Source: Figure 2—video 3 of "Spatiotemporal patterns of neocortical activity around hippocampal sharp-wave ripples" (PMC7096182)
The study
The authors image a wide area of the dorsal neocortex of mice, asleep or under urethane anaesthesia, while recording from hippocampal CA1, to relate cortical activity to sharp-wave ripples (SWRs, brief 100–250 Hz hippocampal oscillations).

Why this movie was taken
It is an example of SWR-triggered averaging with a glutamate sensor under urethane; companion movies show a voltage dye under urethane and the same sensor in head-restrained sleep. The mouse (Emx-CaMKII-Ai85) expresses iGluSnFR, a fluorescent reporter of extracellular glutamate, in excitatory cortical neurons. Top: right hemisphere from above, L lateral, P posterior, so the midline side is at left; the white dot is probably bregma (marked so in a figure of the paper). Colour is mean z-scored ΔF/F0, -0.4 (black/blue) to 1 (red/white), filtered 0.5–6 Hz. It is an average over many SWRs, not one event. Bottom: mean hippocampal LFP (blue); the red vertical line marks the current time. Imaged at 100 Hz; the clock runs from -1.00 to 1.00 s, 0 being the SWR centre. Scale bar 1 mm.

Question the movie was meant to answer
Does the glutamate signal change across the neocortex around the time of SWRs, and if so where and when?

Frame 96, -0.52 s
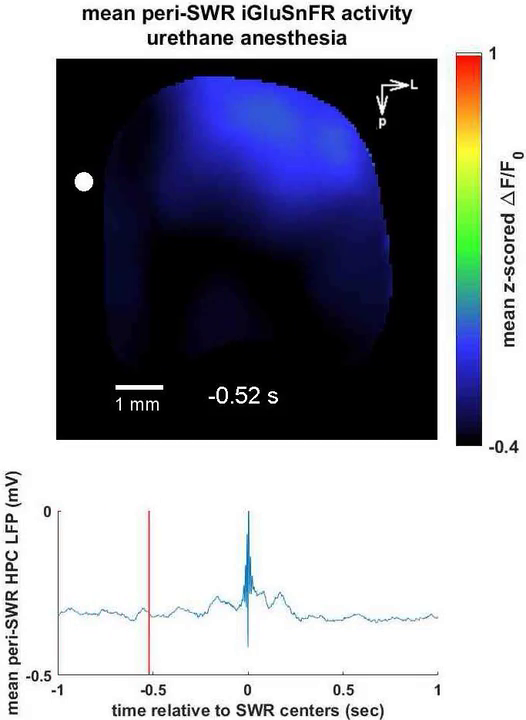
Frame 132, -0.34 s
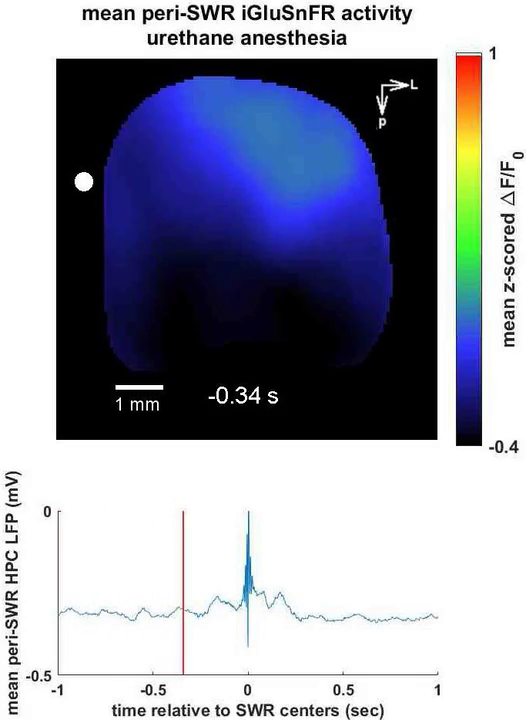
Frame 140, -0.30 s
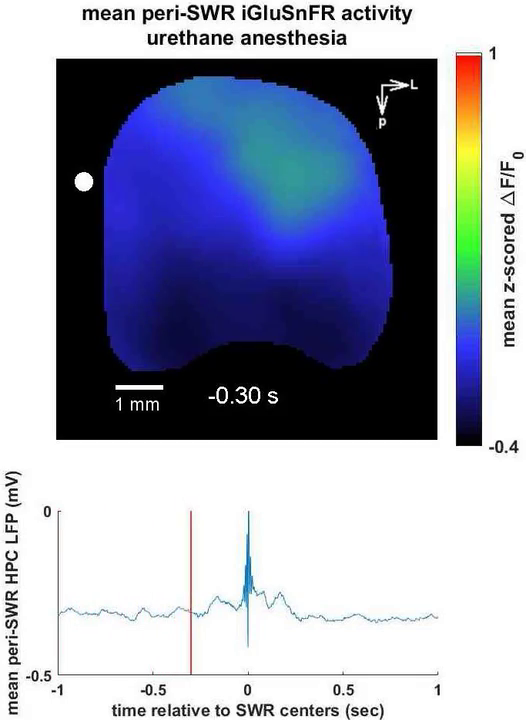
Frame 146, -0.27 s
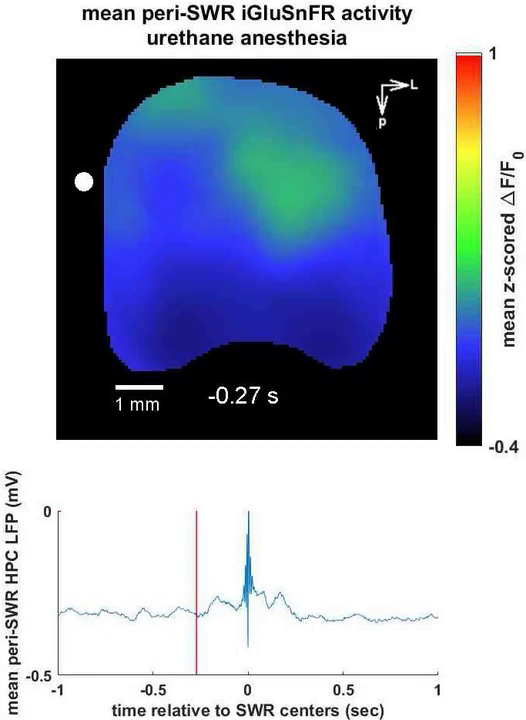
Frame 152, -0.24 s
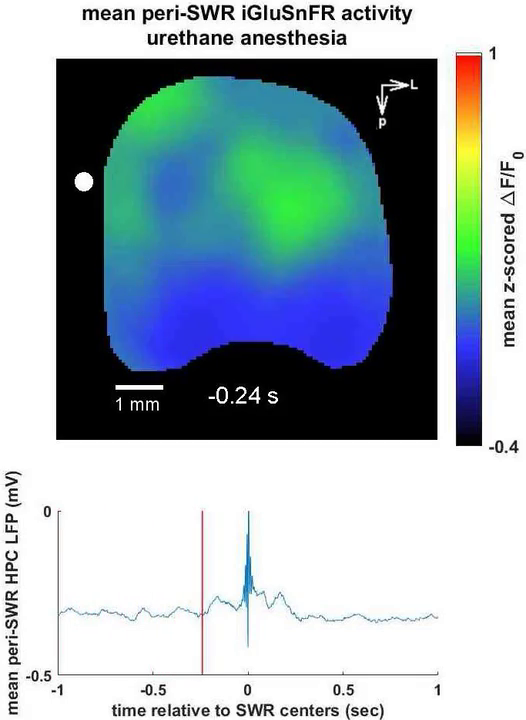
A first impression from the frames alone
Anterolateral dip is one-sided, so it looks like ripple-timed suppression rather than a phase-shifted copy of the common rhythm. Seen in frames: this area barely leaves its mean in the pre-ripple trough and crests only at about 0.13, yet it falls to roughly -0.3 or lower by 0.18-0.24 s, starting while the rest of the cortex is still rising. A simple phase-led version of the posterior cycle should show its own early trough and a sizeable peak. Inference: an added suppressive process may act here, such as competition from posterior networks, withdrawal of thalamic drive or recruited inhibition. This challenges the phase-lead reading in the notes. The summary lists the offset, but not this asymmetry.

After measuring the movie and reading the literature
Front-side cortex dips after ripples, without earlier trough
In one ripple-triggered average from one anaesthetised mouse, the front-outer cortex falls below its usual glutamate level just after the rest of cortex peaks and lacks the dip seen elsewhere beforehand, but the movies cannot show that it is actively suppressed.

What could not be tested comes first. The movie is one filtered average from one mouse, so per-event traces, slow waves without ripples, blood-signal correction and unit recordings are all missing. The shape is seen; its cause is not.

Around a ripple, most of this cortex goes low, high and low again. The anterolateral cortex does not. Its two darkest spots stay at the mean (+0.01, -0.01) while other areas fall to -0.36 or to the display floor. They crest at +0.13 and +0.11 near -0.18 s, cross zero at about the ripple and bottom at -0.29 and -0.25 near 0.24 s, while the arch still rises until -0.02 s. The authors z-score against shuffled times, so below zero means below the random-time level.

The reader's interpretation stands only in part. A lagged, scaled copy of the common cycle fits poorly (R2 0.58-0.67) and predicts an early trough that is absent. That weakens simple phase lead but does not establish suppression. A neighbouring forelimb copy leading by 80 ms reaches 0.86, an inverted, delayed arch copy 0.98, and a copy plus a negative component 0.995. The later low is shared by almost all cortex, shape and timing change gradually, and the second spatial mode also covers the medial strip. Filtering could supply much of the small crest as a flank of the dip, which would favour a dip-only signal.

Other movies limit the claim. The sharp, early dip recurs in 0 of 3. A weaker feature, anterolateral cortex relatively high in the posterior low and slightly low around the ripple, appears in 3 of 3, but sleep values are tiny and the voltage minimum is shared with the other areas. The inverted copy fails to repeat (0.24-0.69), and copy plus negative component fits better in all panels, with more parameters. Both count against my reading. Lip-cortex LFP in other sleeping mice shows weak activation, which counts against suppression. The early lip-cortex trough is missing in 1 of 2 urethane glutamate mice.

The paper plots the patch and reports somatomotor cortex as least modulated; I found no discussion of this dip. The nearest effect is a fall of somatomotor BOLD after ripples in 1 of 2 monkeys. I favour, at about 45%, a weakly participating, partly opposed slow-wave network that enters the later low early. Unfiltered single events, compared with ripple-free slow waves of matched phase, would decide.

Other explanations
1. Ripple-timed active suppression (recruited inhibition, thalamic withdrawal, network competition), about 22%. For: AL falls below its random-time mean at about 0 s while other areas are high; the copy-plus-negative model fits best. Against: more parameters; sharp dip in 0 of 3 other movies; trough no deeper than elsewhere; lip-cortex LFP shows a small negative deflection (about -3 near 0.07 s), which the authors define as activation (different mice, unrestrained sleep, deeper electrode).
2. Phase lead or travelling slow wave with falling amplitude, about 23%. For: graded crest and down-crossing times; the neighbouring forelimb copy leading by 80 ms reaches R2 0.86. Against: that copy still predicts a crest of 0.14 but a dip of -0.20 and a pre-trough of -0.08 (observed -0.27 and 0.00); distant areas fit worse.
3. Filter, about 5% as sole cause. In a simulated zero-phase 0.5-6 Hz filter, a purely negative pulse makes flanks of 18-44% of the dip, 0.17-0.49 s before it. The observed crest is about 45% of the dip and 0.42 s before it, so much or nearly all of the crest could be a flank. That would favour a dip-only signal. The filter cannot create the dip. The real filter is uncertain: captions say 0.5-6 Hz, Methods say 0.1-6 Hz FIR.
4. Haemodynamic absorption, about 5%. No correction found in the passages read; not testable here. Against: the dip is fast.
5. Display clipping: rejected for AL; it only truncates the comparison areas.

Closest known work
PMC4791429 (opened), nearest for the effect: anaesthetised monkeys; default-mode BOLD rises after ripples and ventral somatomotor BOLD falls significantly in 1 of 2 monkeys (p=0.006). Same direction; differs in species, signal and a seconds-long time scale.
PMC7096182 (source, opened): same data plotted, weak somatomotor modulation reported, post-ripple dip not discussed in the passages read.
PMC9876570 (opened in passages): same laboratory, awake mice; voltage falls after ripples most in retrosplenial cortex, glutamate rises in all regions. Different state and place, opposite glutamate sign.
Left as new: only the sub-second shape in one mouse, an early anterolateral glutamate low without a matching earlier trough. Searches found no closer match.

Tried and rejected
- Single positive lagged copies: poor from distant areas; the forelimb copy reaches 0.86.
- Trace plus derivative (quadrature): at most 0.74.
- Long-lag fits near 0.8 s: discarded as degenerate overlap.
- Inverted copy as a general rule: 0.98 in the main movie but 0.24-0.69 in the other four panels.
- Unusually deep dip: rejected; the post trough is cortex-wide.
- Clipping as the cause of the AL shape: rejected.

